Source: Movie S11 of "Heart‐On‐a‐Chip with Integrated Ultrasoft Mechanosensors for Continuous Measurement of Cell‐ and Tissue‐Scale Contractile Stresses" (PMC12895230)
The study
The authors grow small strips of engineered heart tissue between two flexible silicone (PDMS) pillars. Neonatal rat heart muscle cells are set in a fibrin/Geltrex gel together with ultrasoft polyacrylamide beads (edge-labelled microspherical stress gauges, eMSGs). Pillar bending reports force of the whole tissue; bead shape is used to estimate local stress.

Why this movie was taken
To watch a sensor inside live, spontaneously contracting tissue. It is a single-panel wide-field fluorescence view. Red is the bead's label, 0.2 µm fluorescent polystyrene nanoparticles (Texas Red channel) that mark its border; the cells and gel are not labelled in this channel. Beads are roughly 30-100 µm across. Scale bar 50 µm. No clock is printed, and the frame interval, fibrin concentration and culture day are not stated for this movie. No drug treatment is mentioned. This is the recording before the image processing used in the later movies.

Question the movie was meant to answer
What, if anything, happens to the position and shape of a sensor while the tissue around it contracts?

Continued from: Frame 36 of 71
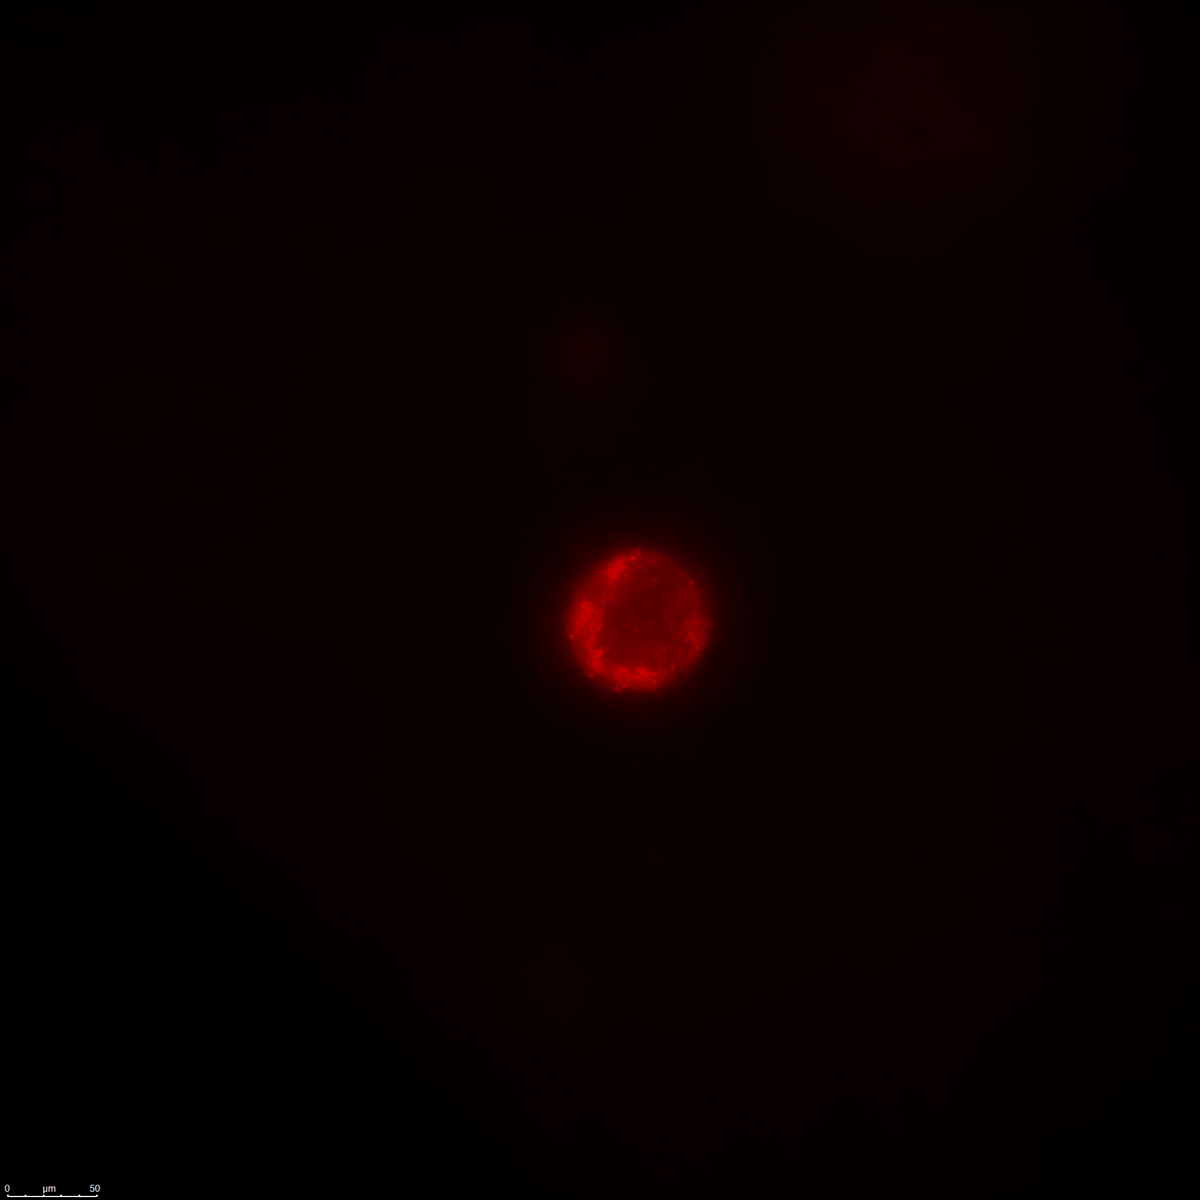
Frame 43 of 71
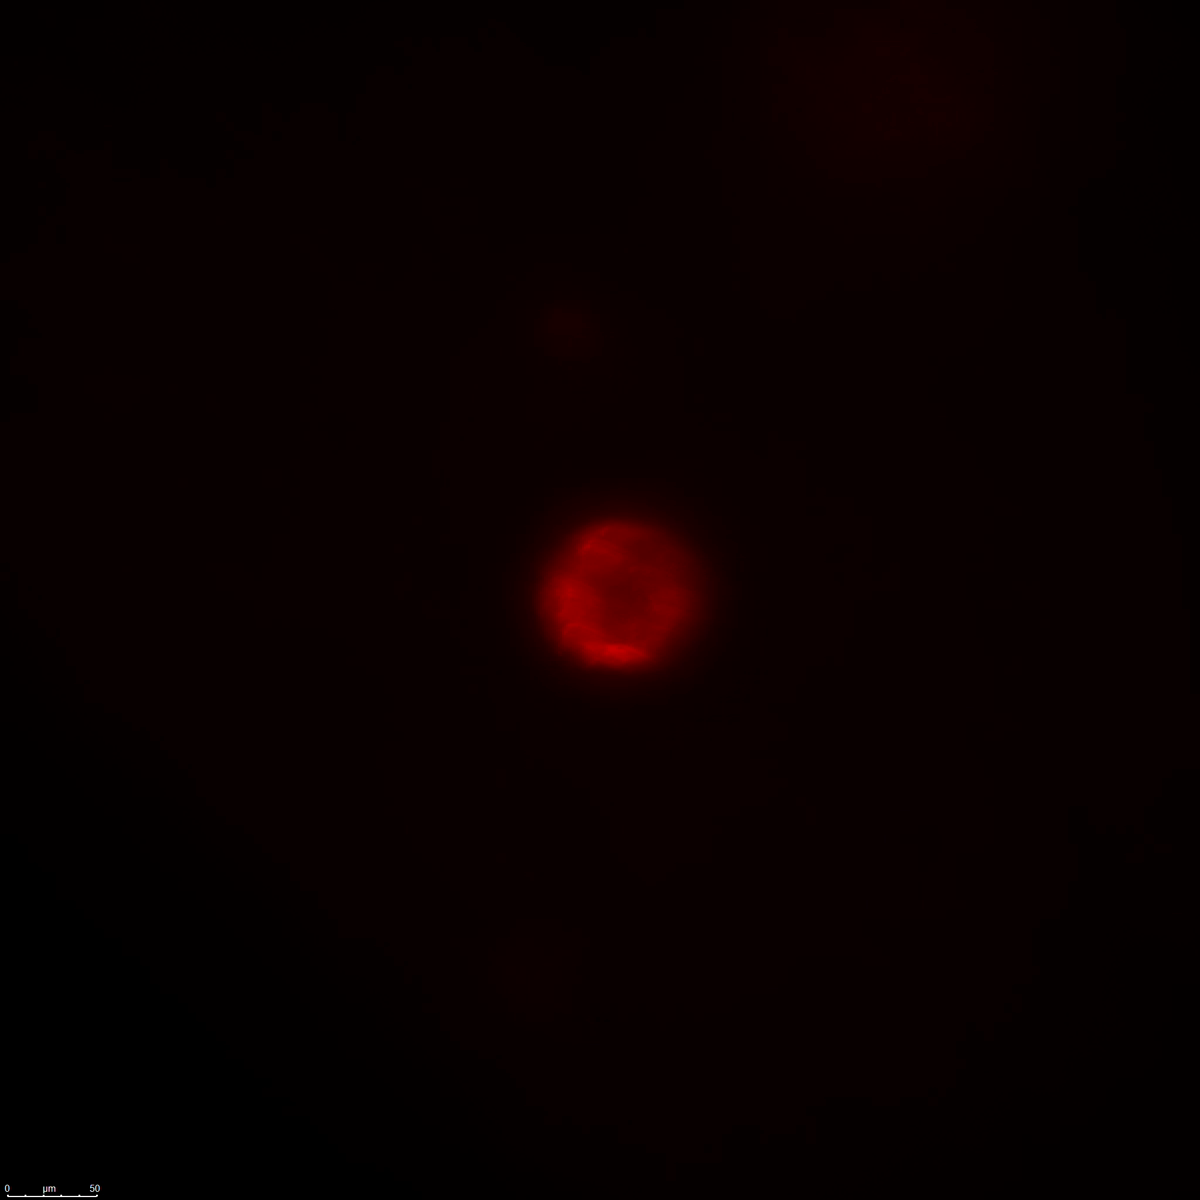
The tissue completes its rest after the seventh beat and then probably begins an eighth. The sensor moves no more than about 1-2 µm from frame 36 through frame 41, staying circular with crisp nanoparticle patches, so frame 36 had essentially reached rest already. By frame 42 the myocyte network has carried it about 8 µm sideways, then sweeps it about 24 µm by frame 43, toward the faint neighbouring bead and back across.

This closely repeats frames 33-34. A repeated path suggests that similar regions shorten first in these two beats, perhaps because excitation spreads from the same trigger site, even though rest intervals vary. The neighbour follows both moves almost equally, leaving the gap near 150 µm, so bulk transport again dominates over shortening between them.

The sensor looks larger in both directions and perhaps 5-10% wider across the line to the neighbour. Its patches keep their order but form soft, curved streaks, so defocus and motion along a bending path could explain this; contractile strain remains unproven.

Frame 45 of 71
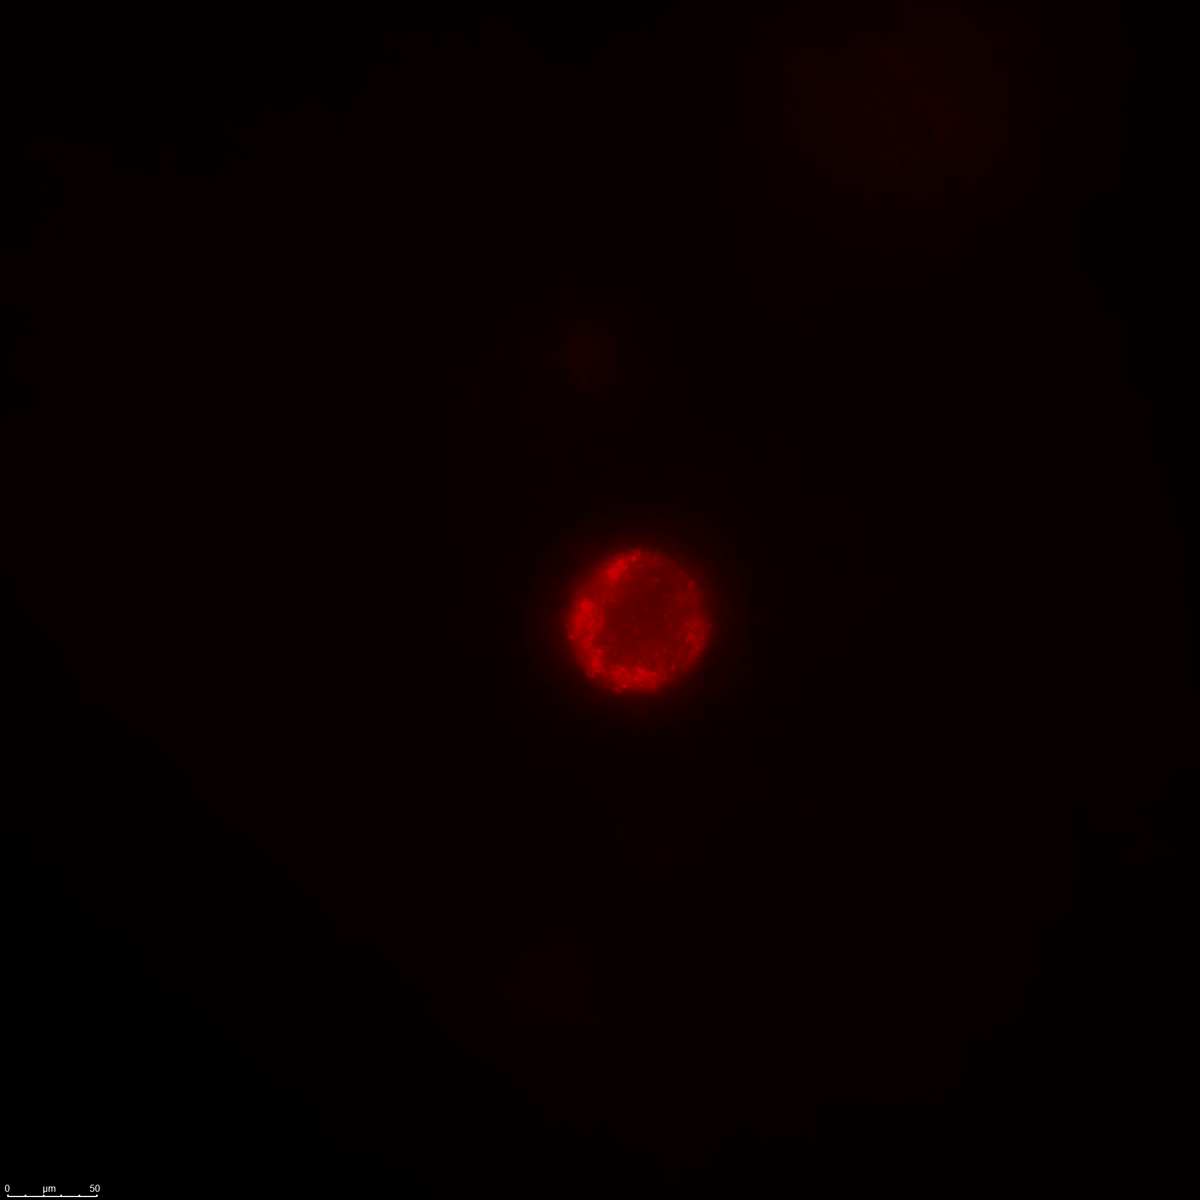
The tissue is probably relaxing from its eighth beat, with calcium being cleared, cross-bridges detaching, and the gel and pillars drawing the myocyte network back. It carries the sensor about 10 µm away from the faint neighbouring bead, then about 8 µm along a more sideways path. The curve and slowing closely repeat frames 34-36, so return as well as outward motion appears repeatable. Regions of the strip may therefore contract and relax in a similar sequence in these two beats, despite irregular rests.

The neighbour follows by a broadly similar distance and the gap stays near 150 µm, again favouring bulk transport.

The sensor loses its extra width and becomes nearly circular, about 78-79 µm across. Most of this happens by frame 44, while its nanoparticle patches are still streaked along the path; by frame 45 they are crisp and in the same order. Release of a small contractile load is possible, but the refocusing could also explain it. No lasting in-plane strain or rotation is evident. The bead is within about 1-2 µm of its earlier resting place, so recoil is nearly complete.

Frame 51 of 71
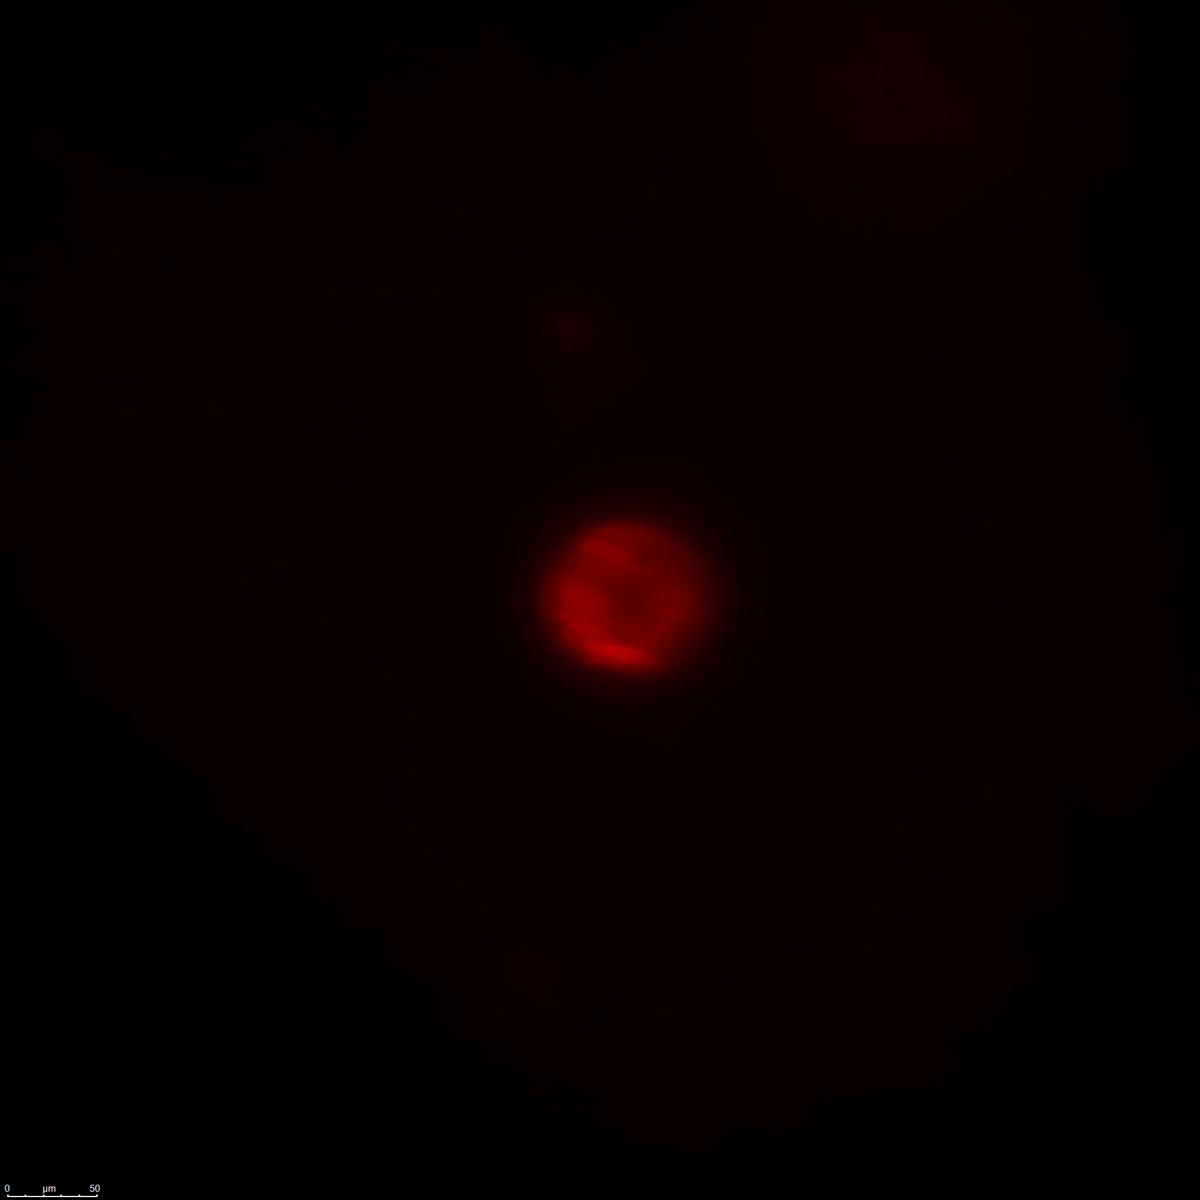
The tissue rests after its eighth beat and then probably begins a ninth. The sensor shifts no more than 1-2 µm between frames 45 and 49, so frame 45 was already essentially at rest. The myocytes then carry it about 6 µm sideways by frame 50 and roughly 20 µm back across and toward the faint neighbouring bead by frame 51, repeating the seventh and eighth starts. The neighbour follows similarly and the gap stays near 150 µm, which again favours bulk transport.

Movement began near frames 33, 42 and 50, so beats are now fewer and more evenly spaced than the first six, which started three to five frames apart. The triggering cells may have settled into a slower rhythm, though three starts are little evidence.

The sensor looks larger and perhaps 5-10% wider sideways. Its nanoparticle patches are smeared in nearly that direction, more sideways than its net path, suggesting that the tissue was turning during the exposure. Motion and defocus could therefore explain the oval; contractile strain remains unproven.

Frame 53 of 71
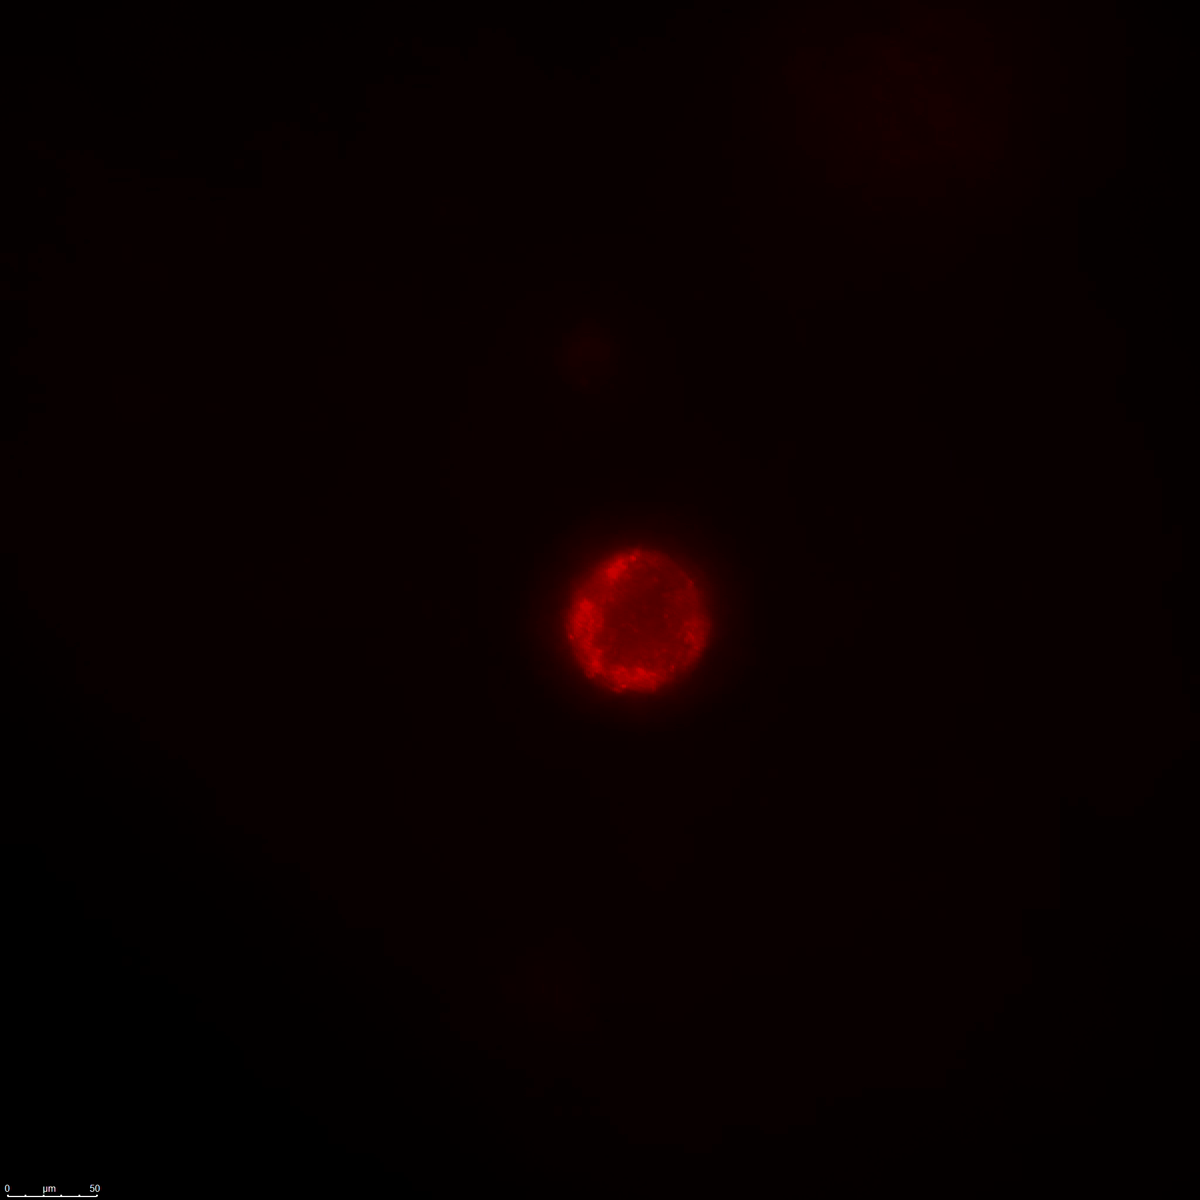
The tissue is probably relaxing from its ninth beat, with calcium being cleared, cross-bridges detaching, and the gel and pillars drawing the myocyte network back. It carries the sensor about 7 µm away from the faint neighbouring bead, then about 10 µm along a more sideways path. This return curves like the seventh and eighth, supporting a repeatable sequence of regional contraction and relaxation. This time the second step is the longer one, so these samples probably caught a slightly earlier phase, although slower relaxation is possible.

The neighbour moves about as far and the gap stays near 150 µm, again favouring bulk transport.

The sensor's extra width largely disappears by frame 52, as the streaking of its nanoparticle patches turns from sideways to oblique. By frame 53 the bead is nearly circular, about 78 µm across, with crisp patches in the same order, and within about 2 µm of its earlier resting place. This strengthens motion and defocus as explanations for frame 51's oval. Sharp texture suggests the tissue has nearly stopped.

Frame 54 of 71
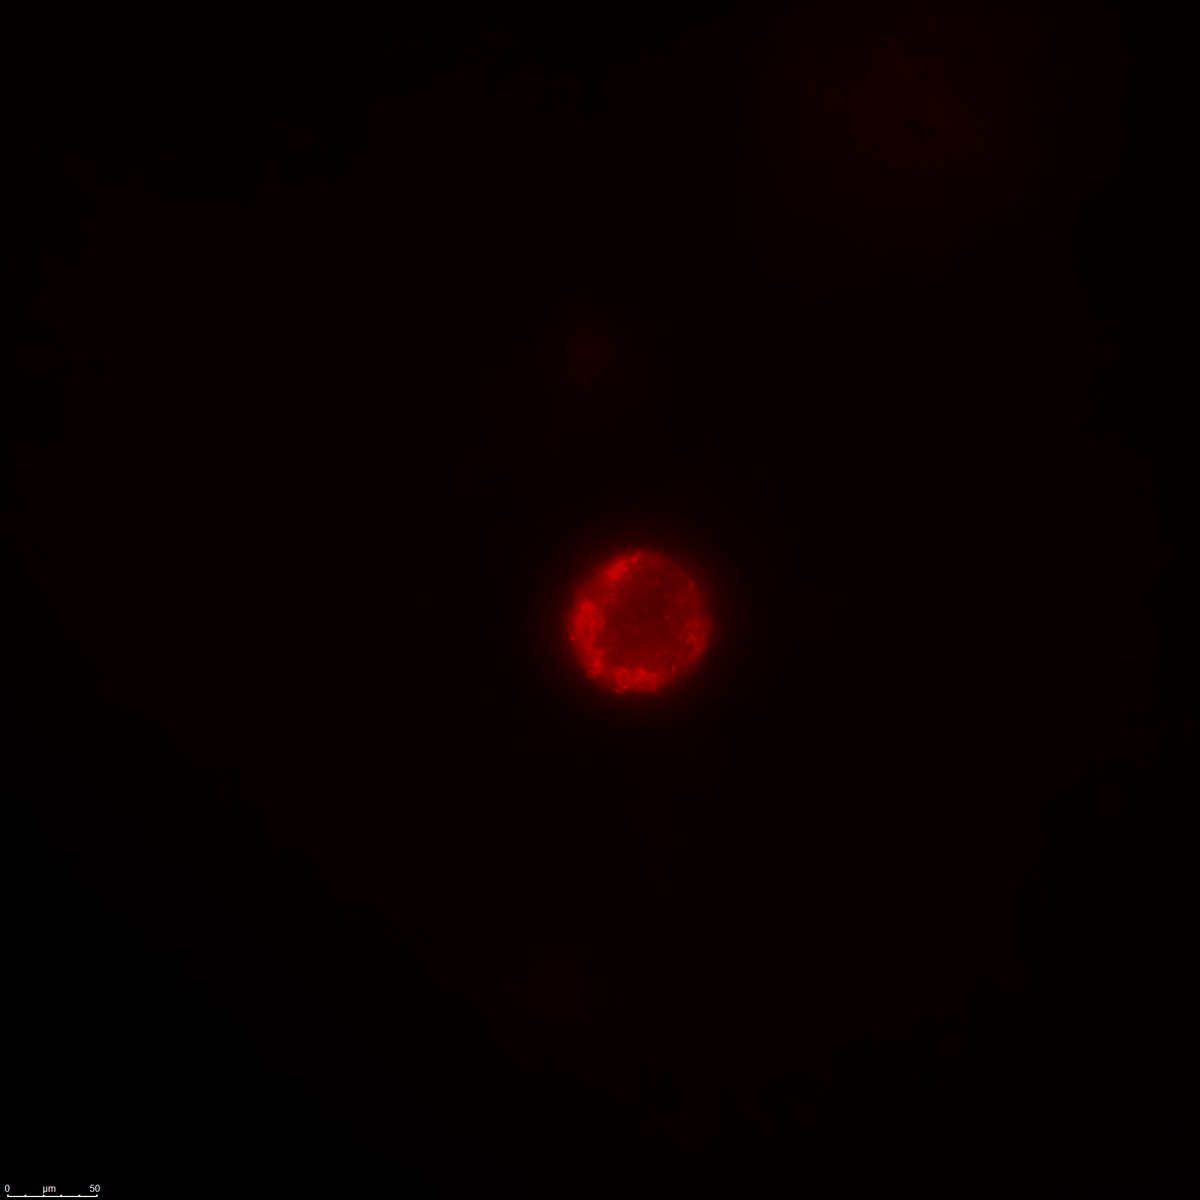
The tissue has essentially reached rest after its ninth beat. The myocyte network carries the sensor only about 1 µm in this step, after about 10 µm in the one before, and the faint neighbouring bead stays in place within its blur. This supports frame 53 as the end of recoil: most cross-bridges have probably detached, and the remaining passive tension in cells and gel balances the pull of the pillars. One quiet interval cannot show how long the pause will last.

Rest again arrives about three frames after movement began, as in the seventh and eighth beats. The contraction-relaxation cycle therefore looks similar in length from beat to beat, while the pauses between cycles have varied more.

The sensor remains nearly circular, about 78 µm across, with crisp nanoparticle patches in the same order, so this beat leaves no resolvable in-plane strain or rotation.

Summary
Rat heart muscle cells in this fibrin/Geltrex strip probably produce nine spontaneous beats by frame 54, with movement starting near frames 5, 10, 13, 17, 22, 25, 33, 42 and 50. The last part of the file adds starts near 57, 63 and 70. From other work, a calcium rise lets myosin pull on actin, gap junctions spread the excitation, and calcium removal lets the gel and pillars recoil. None of these steps is visible here; the nanoparticle-edged sensor reports only the resulting tissue motion.

In most beats the tissue carries the bead in one fast sweep of about 19-26 µm, often after a smaller sideways shift, and brings it back within about three frames. The first six starts are three to five frames apart, with little or no rest; after a pause at frames 27-32, starts are six to nine frames apart. In every rest the bead returns to within about 2-3 µm of its frame 1 position, so the tissue behaved largely elastically. Without a clock, rates cannot be given.

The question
Position is clear: contracting tissue repeatedly carries the sensor about 15-20 µm from rest and returns it (frames 6, 13, 22, 36, 54). A fainter neighbouring bead moves with it at a nearly constant 150 µm, so the tissue transports the sensor, with no sign of it slipping through the gel.

Shape is less certain. At rest the bead is about 5% longer along one fixed oblique axis. Near full displacement in several beats (frames 6, 13, 22, 25) this rises to roughly 9-12% along a similar axis, oblique to the path, and falls back on return. Allowing for blur, the nanoparticle pattern fits a stretch of about 2-3% with 1-2% shortening across it and a turn of 2-3 degrees, absent at rest. A small reversible strain is therefore plausible. Displacement or tilt along the viewing axis recurs with it and could imitate it. In other frames (10, 18, 43, 51) motion and defocus explain most of the larger outline. No lasting strain or rotation is resolved.

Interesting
First, rest intervals vary more than beat duration. Competing trigger sites or unstable calcium release could explain this. An untreated tissue in the same study (Movie S8) also beats at uneven intervals with similar twitches; elsewhere, rat engineered heart tissue fires in bursts and pauses [PMC4160570], and rat heart cell layers on silicone shift among several trigger sites [PMC4452796]. I am confident of the irregularity, not its cause. Longer, faster recordings with calcium imaging, then pacing, would test it.

Second, the path is not the same in every beat. Beats seven to nine start to one side and return along curved paths, whereas the first starts to the other side, as does the one at frame 70. Excitation may enter from different sites, although sparse sampling could mix phases of one path. Mapping voltage and displacement together, then pacing from opposite ends, should show whether the path changes.

Third, the bead's oblique elongation recurs with contraction. If real, the myocytes around it load it along a fixed direction, perhaps that of local cell alignment. I have moderate confidence in the recurrence and low confidence in strain. Fast volumetric imaging, with a stiff undeformable bead as control, would separate strain from focus.

